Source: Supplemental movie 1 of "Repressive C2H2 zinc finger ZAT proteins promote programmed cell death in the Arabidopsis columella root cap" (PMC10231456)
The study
The authors look for transcription factors involved in developmental programmed cell death in the Arabidopsis root cap, and test what the C2H2 zinc finger protein ZAT14 does there, using inducible expression lines, reporter lines and mutants.

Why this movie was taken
To follow one living root over time after ZAT14 is switched on. The seedling carries proHTR5:XVE>>ZAT14-GFP, in which estradiol turns on ZAT14-GFP from a ubiquitous promoter. It was grown for 5 days, then placed under an agar slab with 10 µM estradiol and propidium iodide (PI). Green is ZAT14-GFP; magenta is PI, a dye that does not cross intact membranes, so PI inside a cell indicates a permeabilised plasma membrane. Single-panel confocal time course, one frame every 30 min; the printed clock runs from 06:00 h to 19:30 h, and imaging began 6 h after induction. Scale bar 100 µm. A separate movie shows an NLS-GFP control root.

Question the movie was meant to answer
How do GFP signal, PI staining and growth of the root behave over the hours after induction, and where and when does anything change?

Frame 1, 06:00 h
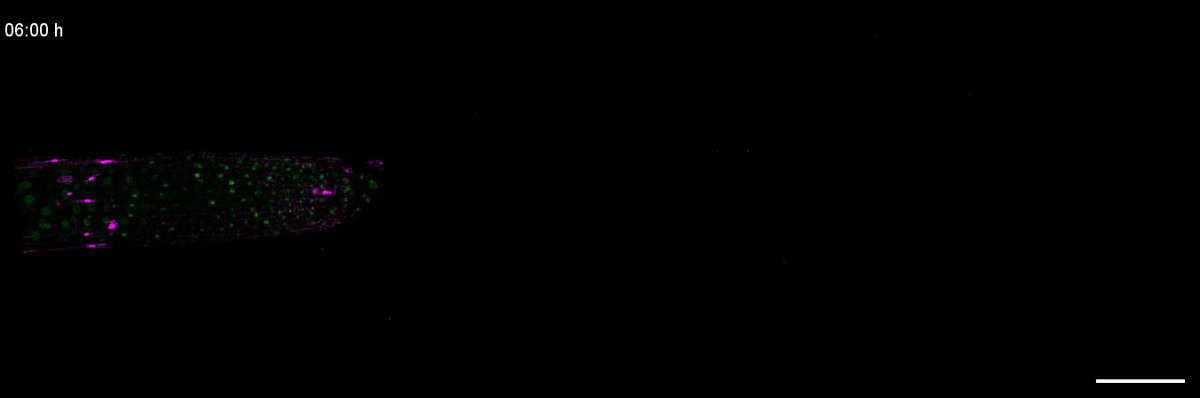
This is the growing tip of an Arabidopsis root. Meristem cells divide behind the apex, and their daughters elongate farther back and push the tip forward. A root cap encloses the meristem, with columella at the front and lateral root cap along the flanks. In wild-type roots, lateral root cap cells finish differentiation with programmed cell death near the start of the elongation zone, and corpse clearance follows, so death is normally confined to certain cells and positions. The experiment overrides that confinement: estradiol activates XVE, which drives ZAT14-GFP in potentially every cell type, testing whether this factor can alter growth or kill cells that would not normally die.

Six hours in, induction has already worked. ZAT14-GFP sits in round, nucleus-sized spots from the cap back to the older cells, as expected for a transcription factor, though still weak enough to need brightening. The root keeps its tapered shape and ordered files. PI mostly traces the outer surface and cell walls, which it stains without entering living cells. Brighter patches just behind the apex and in some older cells could be permeabilised cells, perhaps normal cap turnover or early damage, or merely dense wall staining. One frame cannot separate these, nor show whether the root is growing.

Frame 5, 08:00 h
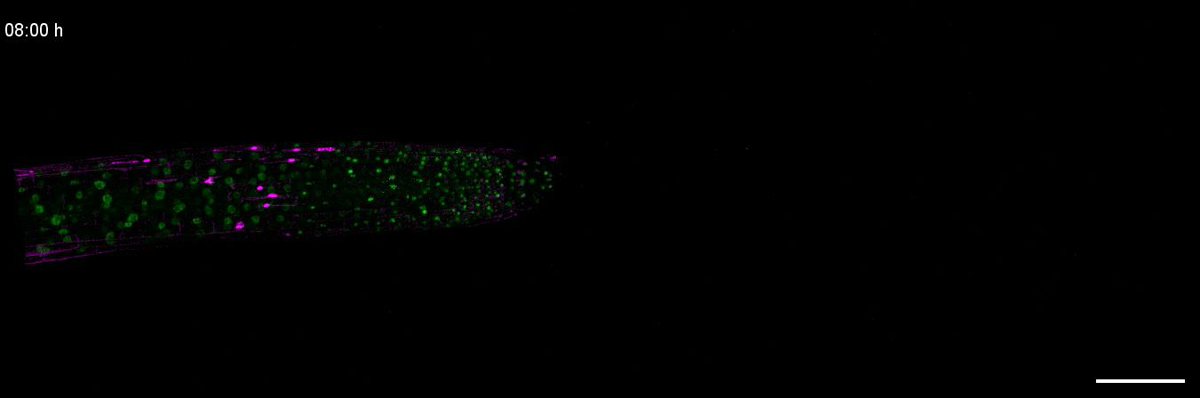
The root is still growing at close to full pace while ZAT14-GFP accumulates. The tip advances about 50 µm per half hour, nearly 200 µm in all, with no clear slowing, so cells in the elongation zone are still expanding and driving the apex forward. At equal gain, ZAT14-GFP is brighter in nuclei of the cap, meristem and older cells, consistent with continued XVE-driven synthesis.

PI shows no spreading wave of permeabilisation, but lateral root cap cells are probably dying on schedule. Small, strongly stained bodies, already present at 06:00 h, form a band across the root about 300 µm behind the tip, where tissue starts to elongate. The largest travels forward with the root but falls behind the tip, from about 300 to 360 µm, as cells ahead of it elongate. New bodies appear at about 300–330 µm by 07:30 and 08:00 h, so the band is renewed as older ones recede. The NLS-GFP control root has a few such bodies in the same zone at these times, which favours normal turnover, though ZAT14 could be adding some. The PI patch just behind the apex moves with the tip, then fades after 07:00 h, through either clearance or a change in focal plane. ZAT14's presence has therefore not yet stopped growth or caused general death; its downstream programme may need more protein or time.

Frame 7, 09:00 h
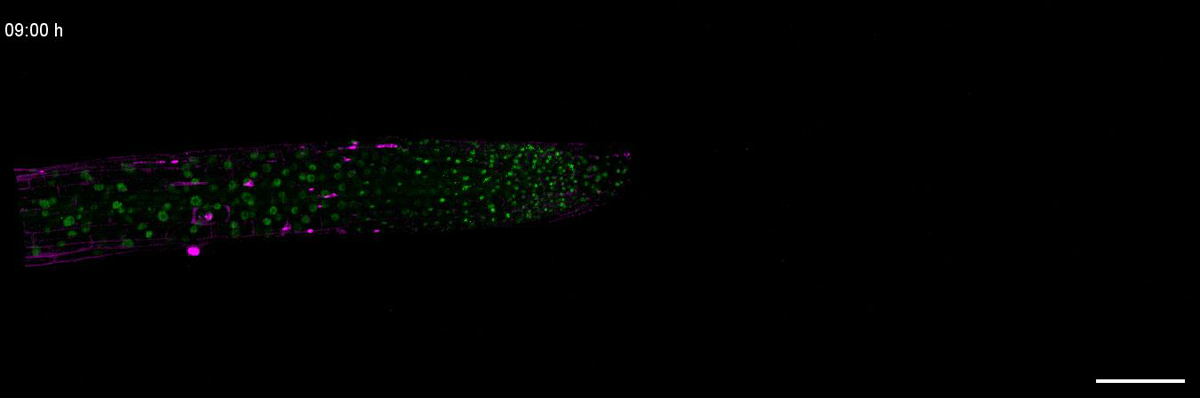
The root keeps growing and accumulating ZAT14-GFP, but an isolated cell in the older, elongated tissue now appears to have lost membrane integrity. About 470 µm behind the tip, PI newly marks one cell's outline and a compact internal body, probably its nucleus, within a single 30-min interval. Internal PI makes this better evidence for permeabilisation than bright walls alone. A PI-positive body also appears at the nearby root surface; it could be another dying cell, expelled contents or a detached cap remnant. ZAT14 may have triggered this death, but one cell could also reflect cap turnover or handling damage, and its neighbours still show ZAT14-GFP nuclei without PI filling.

The tip advances about 45, then 40 µm per half hour, slightly below its earlier 50 µm. This may be the first hint of reduced cell expansion, though the difference is small. The earlier PI-stained body keeps falling behind the tip, to about 390 µm, so tissue ahead of it is still elongating.

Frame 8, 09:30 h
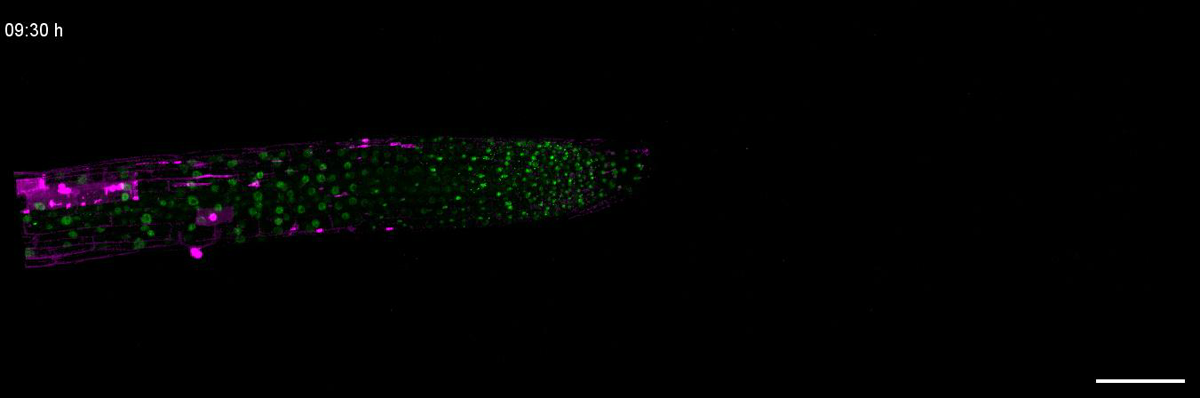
Death is now reaching several cells in the oldest tissue in view, while growth slows clearly. Within 30 min, PI has flooded at least two adjoining elongated cells about 575–715 µm behind the tip, leaving a diffuse fill with intense compact bodies, probably nuclei or collapsed cytoplasm where the dye binds nucleic acid. The cell that first took up PI at 09:00 h now fills throughout and its internal body is brighter, confirming that it was permeabilised. These shapes suggest elongated outer cells, perhaps epidermis, which would make normal cap turnover a poor explanation. The NLS-GFP control root has no flooded cells at this time, so ZAT14-driven death is more likely than an effect of mounting or estradiol.

Adjacent nuclei keep ZAT14-GFP, and the meristem and cap show no comparable PI filling, so expression alone does not predict when a cell dies; older cells may be more sensitive.

The tip advances only about 20 µm, half the previous interval. Most of the loss comes from the rear of the growing zone: tissue more than about 460 µm behind the tip added roughly 15 µm in the previous half hour and now adds only a few, while tissue nearer the tip loses much less. Expansion therefore fails first in the maturing stretch where cells are beginning to die. Most cells there still exclude PI, so expansion is probably also being restrained in intact cells, but the few dying ones may mechanically hold back their neighbours.

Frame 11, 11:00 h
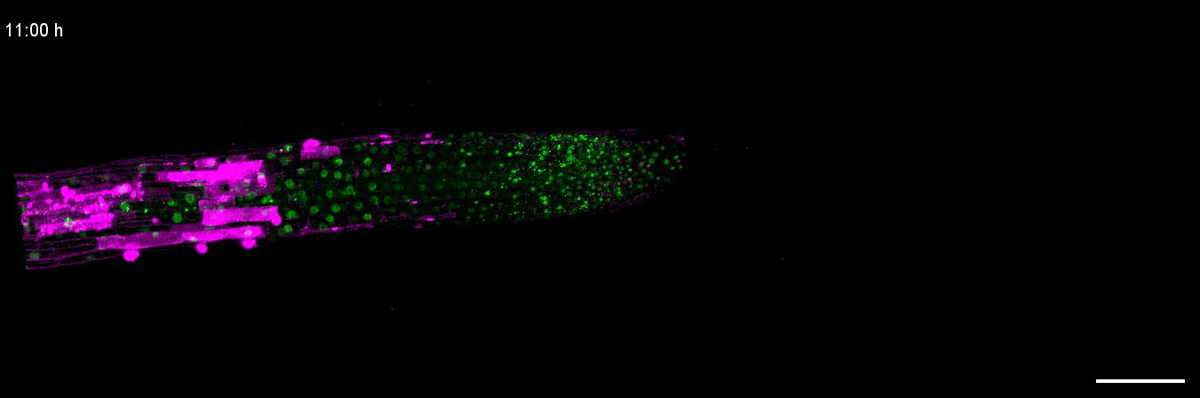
Death in the elongated tissue has become widespread, taking cells one at a time. Whole cells in several files fill with PI up to sharp end walls while neighbours still show PI-free ZAT14-GFP nuclei, so each cell appears to lose membrane integrity on its own schedule. Newly dying cells lie mostly 460–660 µm behind the tip, others extend the oldest patch, and one on the flank reaches nearer 390 µm; the meristem and cap show no comparable filling. Some PI-filled cells still contain GFP-positive nuclei, but so do the survivors, so the label shows that dying cells carry ZAT14 without explaining which die. The NLS-GFP control root has no such flooded files by 11:00 h.

The PI-positive surface bodies now look tied to these deaths. Four have formed, and each appears before or during filling of the cell beside it, making the earlier cap-remnant idea less likely. They are probably extruded cytoplasm or stained outgrowths of dying epidermal cells, perhaps at young root hair sites. Compact bright ZAT14-GFP specks also appear between corpses by 10:30 h, possibly condensed or fragmented nuclei.

Tip advance falls to about 17, 13, then 10 µm per half hour. Tissue more than 460 µm behind the tip has almost stopped extending, and nearly all remaining growth comes from PI-free cells ahead of it. Those cells are also slowing, so the later part of the slowdown is reduced expansion in living cells, probably ZAT14 acting on growth itself. In other work, ZAT14 overexpression caused cell death and inhibited root growth, and ZATs repressed wall-loosening expansin genes (PMC12702618).

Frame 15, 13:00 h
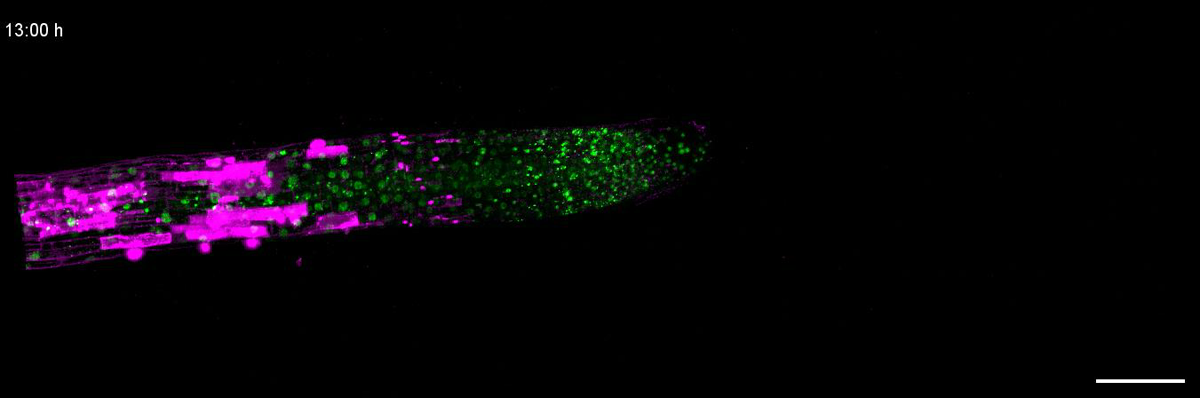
The root has nearly stopped growing, while death spreads more slowly and edges toward the tip. The tip gains about 27 µm in two hours, or 6–7 µm per half hour. Most of that gain lies ahead of the PI-filled flank cell, so living tissue there still expands a little.

A few new cells clearly fill with PI. One joins the front of an already dead file by 12:00 h, about 450 µm behind the tip, and by 13:00 h the gap between the two lower dead files has filled as well. A flank cell near 400 µm is faintly filled at 12:30 h with its ZAT14-GFP nucleus still visible, then stains more strongly, suggesting progressive dye entry after membrane failure. A PI-positive fragment appears beside it at 12:00 h and drifts off; it could be expelled contents or shed cap. At 13:00 h the stained contents of one older corpse draw back from part of its file, so the dead protoplast is probably collapsing.

Small PI-stained bodies multiply about 280–350 µm behind the tip, probably dying lateral root cap cells. The meristem stays largely unfilled. The bright ZAT14-GFP specks seen earlier among the corpses now also multiply in the PI-free tissue ahead of them, while most nuclei there keep about the same size. They may be fragmenting nuclei or clustered protein before death, though a focal shift could contribute.

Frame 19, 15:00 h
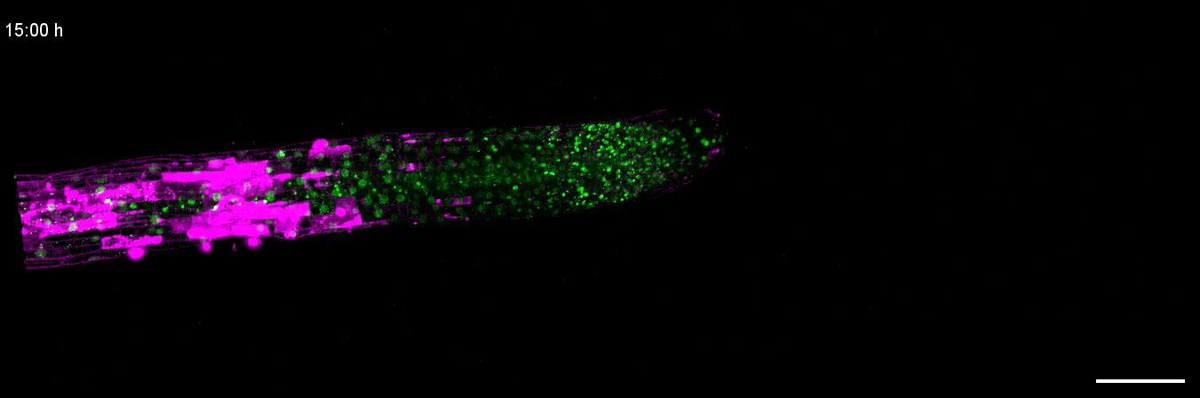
Growth has all but stopped, while death is mainly filling gaps between existing corpses. The tip gains only about 15 µm in two hours, about 4 µm per half hour, and part of that may be the apex tilting sideways.

Narrow cells ahead of one dead file take up PI by 14:00 h, about 440–490 µm behind the tip. On the opposite flank, a cell still PI-free with its ZAT14-GFP nucleus at 14:00 h is faintly filled at 14:30 h and more strongly by 15:00 h. A cell beside the older flank corpse also fills by 15:00 h, yet the leading edge of whole-cell death stays near 400 µm. An older cell shows a rounded, PI-stained body that then fades, probably a shrinking protoplast breaking down.

The small lateral root cap bodies become fewer, consistent with clearance or a focal shift. At the cap apex, which carried only faint surface staining until now, one small PI-positive body appears at 15:00 h beside ZAT14-GFP nuclei, probably the first outer cap cell there to lose membrane integrity. Meristem nuclei keep bright ZAT14-GFP without PI filling, so the tip has nearly stopped advancing without membrane failure in the meristem.

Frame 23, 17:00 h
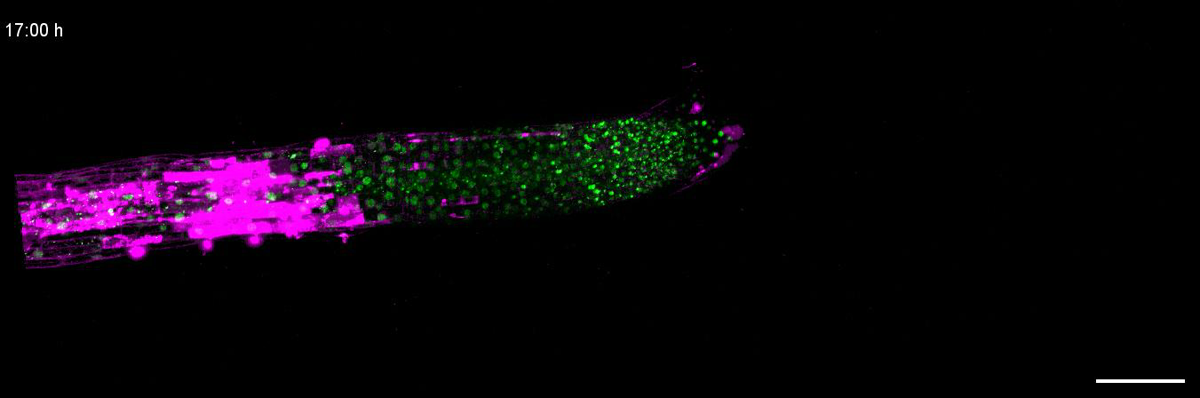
Death is still consolidating in the old tissue, while PI spreads quickly over the outer cap. Remaining gaps between corpses fill one by one, so the separate dead files nearly merge by 17:00 h. Several newly flooded cells contain nuclei positive for both ZAT14-GFP and PI, showing that nuclear ZAT14-GFP can outlast membrane failure. The front of whole-cell death still sits at the flank corpse, which has hardly moved.

At the apex, the small PI-positive body has become a large filled patch by 15:30 h, with nucleus-sized bodies trailing along one cap flank; the staining is most extensive around 16:00–16:30 h and is thinning by 17:00 h. PI-positive fragments stand off the opposite side from 16:00 h. Outer cap cells are probably dying and detaching as a group. The NLS-GFP control root shows no such apical filling at these times, so ZAT14 probably hastens it, though normal cap shedding varies between roots. By 17:00 h a thin PI-stained file also appears along one flank about 210–250 µm behind the tip, probably lateral root cap cells dying beside or just behind the meristem.

The tip's gain of about 20 µm overstates growth, because loosened cap now forms its outline; meristem tissue advances only about 14 µm. Meristem nuclei keep ZAT14-GFP without PI filling, so the meristem itself still resists membrane failure.

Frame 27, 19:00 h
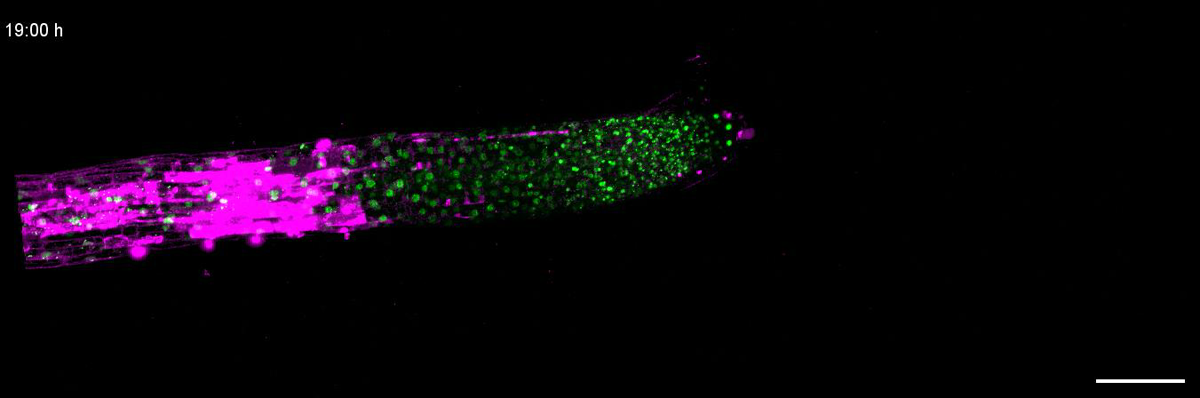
Growth is now barely measurable, and death continues as slow infilling around existing corpses. Meristem and cap nuclei with ZAT14-GFP advance only about 10 µm in two hours, while the flank corpse marking the front of whole-cell death does not move.

On the opposite flank, faint PI filling extends into at least one further cell by 19:00 h, with its ZAT14-GFP nucleus still visible, probably an early stage of dye entry. Beside the older corpses, a nucleus with mainly ZAT14-GFP at 18:00 h is strongly PI-positive by 18:30 h. A nucleus surrounded by dead cells remains largely PI-free until 19:00 h, so neighbouring death does not immediately kill a cell.

The cap is dying from two places. At the apex, broad PI staining breaks into separate nucleus-sized bodies beside still PI-free cap nuclei, and one piece stands clear of the tip by 18:30 h, so outer cap cells are probably dying and detaching individually. Along one flank, the PI-stained file that appeared at 17:00 h brightens and becomes more continuous, probably as more lateral root cap cells in that file die or collapse. Meristem nuclei beneath keep ZAT14-GFP without PI filling, so the root tip has been nearly still for hours without widespread membrane failure there.

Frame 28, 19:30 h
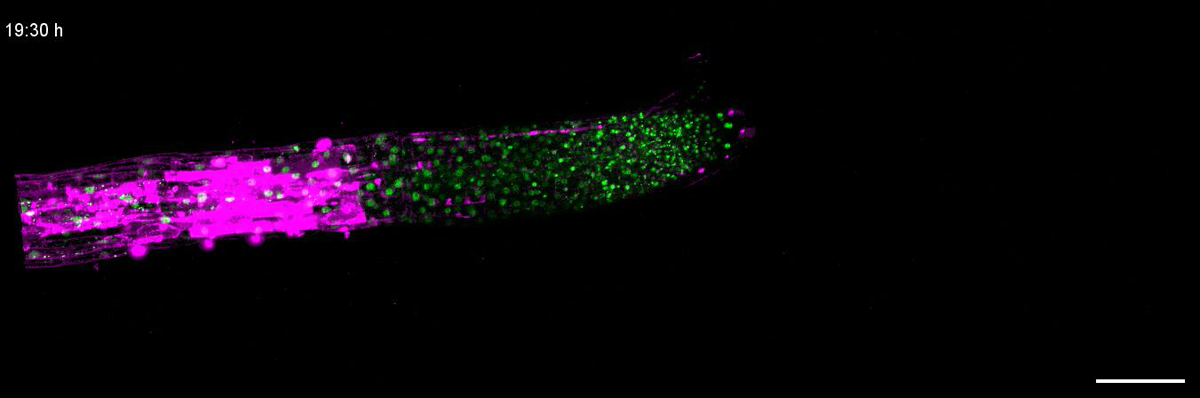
The root ends the recording essentially arrested, but cells are still dying. The apex gains no more than a few micrometres and the large corpses keep their outlines and sharp end walls. Yet PI floods more of the elongated tissue in this half hour than in the previous two hours, roughly 1,900 against 1,700 µm². One cell fills in the oldest tissue and others fill the space beside the flank corpse, level with the leading edge; two small PI-positive bodies lie just ahead of it. A slight focal shift probably contributes, because nuclei change apparent position while corpse walls stay fixed. The PI-stained file along the flank reaches about 40 µm closer to the tip, so death in the lateral root cap is probably extending beside the meristem.

Nuclei in the meristem and in most tissue ahead of the corpses keep ZAT14-GFP without PI filling. Over the whole movie, ZAT14-GFP accumulation came first, then slowing and asynchronous death together in maturing elongated cells, then slowing in the PI-free cells ahead and late death in the cap. This suggests that ZAT14 restrains growth partly separately from killing, and that cell maturity probably sets sensitivity to death. The NLS-GFP control root keeps advancing to the end and floods no elongated files, so mounting, imaging and estradiol alone do not explain either effect.

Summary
Estradiol activates XVE, which drives ZAT14-GFP across root tissues. The protein accumulates in nuclei, where a transcription factor can alter gene expression. Nuclei are already labelled at 06:00 h, brighten strongly over the following hours and level off after about 14:00 h. Until 08:00 h the root still grows at about 50 µm per half hour, as expanding cells push the tip forward. Growth slips from 09:00 h, halves by 09:30 h, and falls to 6–7 µm per half hour by 13:00 h; by 19:30 h it is barely measurable.

The first convincing membrane failure in elongated tissue appears at 09:00 h, several cells flood with PI by 09:30 h, and death is widespread by 11:00 h. Cells fail individually, then the gaps fill until corpses nearly merge by 17:00 h, and filling continues at 19:30 h. The leading edge of death stalls about 400 µm behind the tip. PI-positive cells appear at the cap apex from 15:00 h and along one flank of the cap from 17:00 h, while the meristem keeps nuclear ZAT14-GFP without widespread PI entry.

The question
The movie answers the descriptive question clearly and the causal one in part. ZAT14-GFP rises first (06:00 to 09:00 h). Growth slows from 09:00 to 09:30 h, just as the first elongated cells take up PI, and nearly stops by 13:00 h. The first halving comes mostly from tissue more than about 460 µm behind the tip, the stretch where cells begin to die; afterwards PI-free cells ahead of the corpses also stop expanding, which death cannot directly explain. Death is concentrated in older, elongated cells (09:30, 11:00, 13:00 and 17:00 h), with late death in the cap (15:00 to 19:30 h).

The NLS-GFP control root, treated the same way, advances about 30–40 µm per half hour until 13:00 h, then slows gradually to about 15 µm and curves. PI stains walls of its older cells but floods no elongated files and fills no apical cap cells. Mounting, imaging and estradiol therefore do not account for the arrest or the death, although mild late slowing occurs without ZAT14. One root of each kind still needs replicates.

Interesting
1. The death front stalls once growth stops. Cells may become sensitive only after maturing, and arrest may stop supplying newly mature cells. Confidence is moderate for the pattern, low for the cause; PI may also reach the meristem poorly. In other work, ZAT14 overexpression caused cell death and inhibited root growth, and ZATs repressed expansin genes (PMC12702618), so weakened wall loosening could halt growth separately. Test by inducing ZAT14 in single zones, or slowing growth independently, with a second viability dye.

2. Corpses in elongated tissue persist for hours, and some nuclei keep GFP after PI entry, whereas small bodies in the probable lateral root cap become fewer. Killing may occur here without the normal clearance programme. Confidence is moderate for persistence, low for the mechanism, since focus shifts. Test with programmed cell death and nuclease reporters, and nuclear and vacuolar markers.

3. Rounded PI-positive bodies form at the surface beside dying cells, some before those cells fill; the control root has none. They may be cytoplasm bursting through weakened walls, perhaps at root hair initiation sites; cell swelling is reported after ZAT14 overexpression (PMC12702618). Confidence is low. Test with membrane and hair-cell markers, hairless mutants and faster three-dimensional imaging.

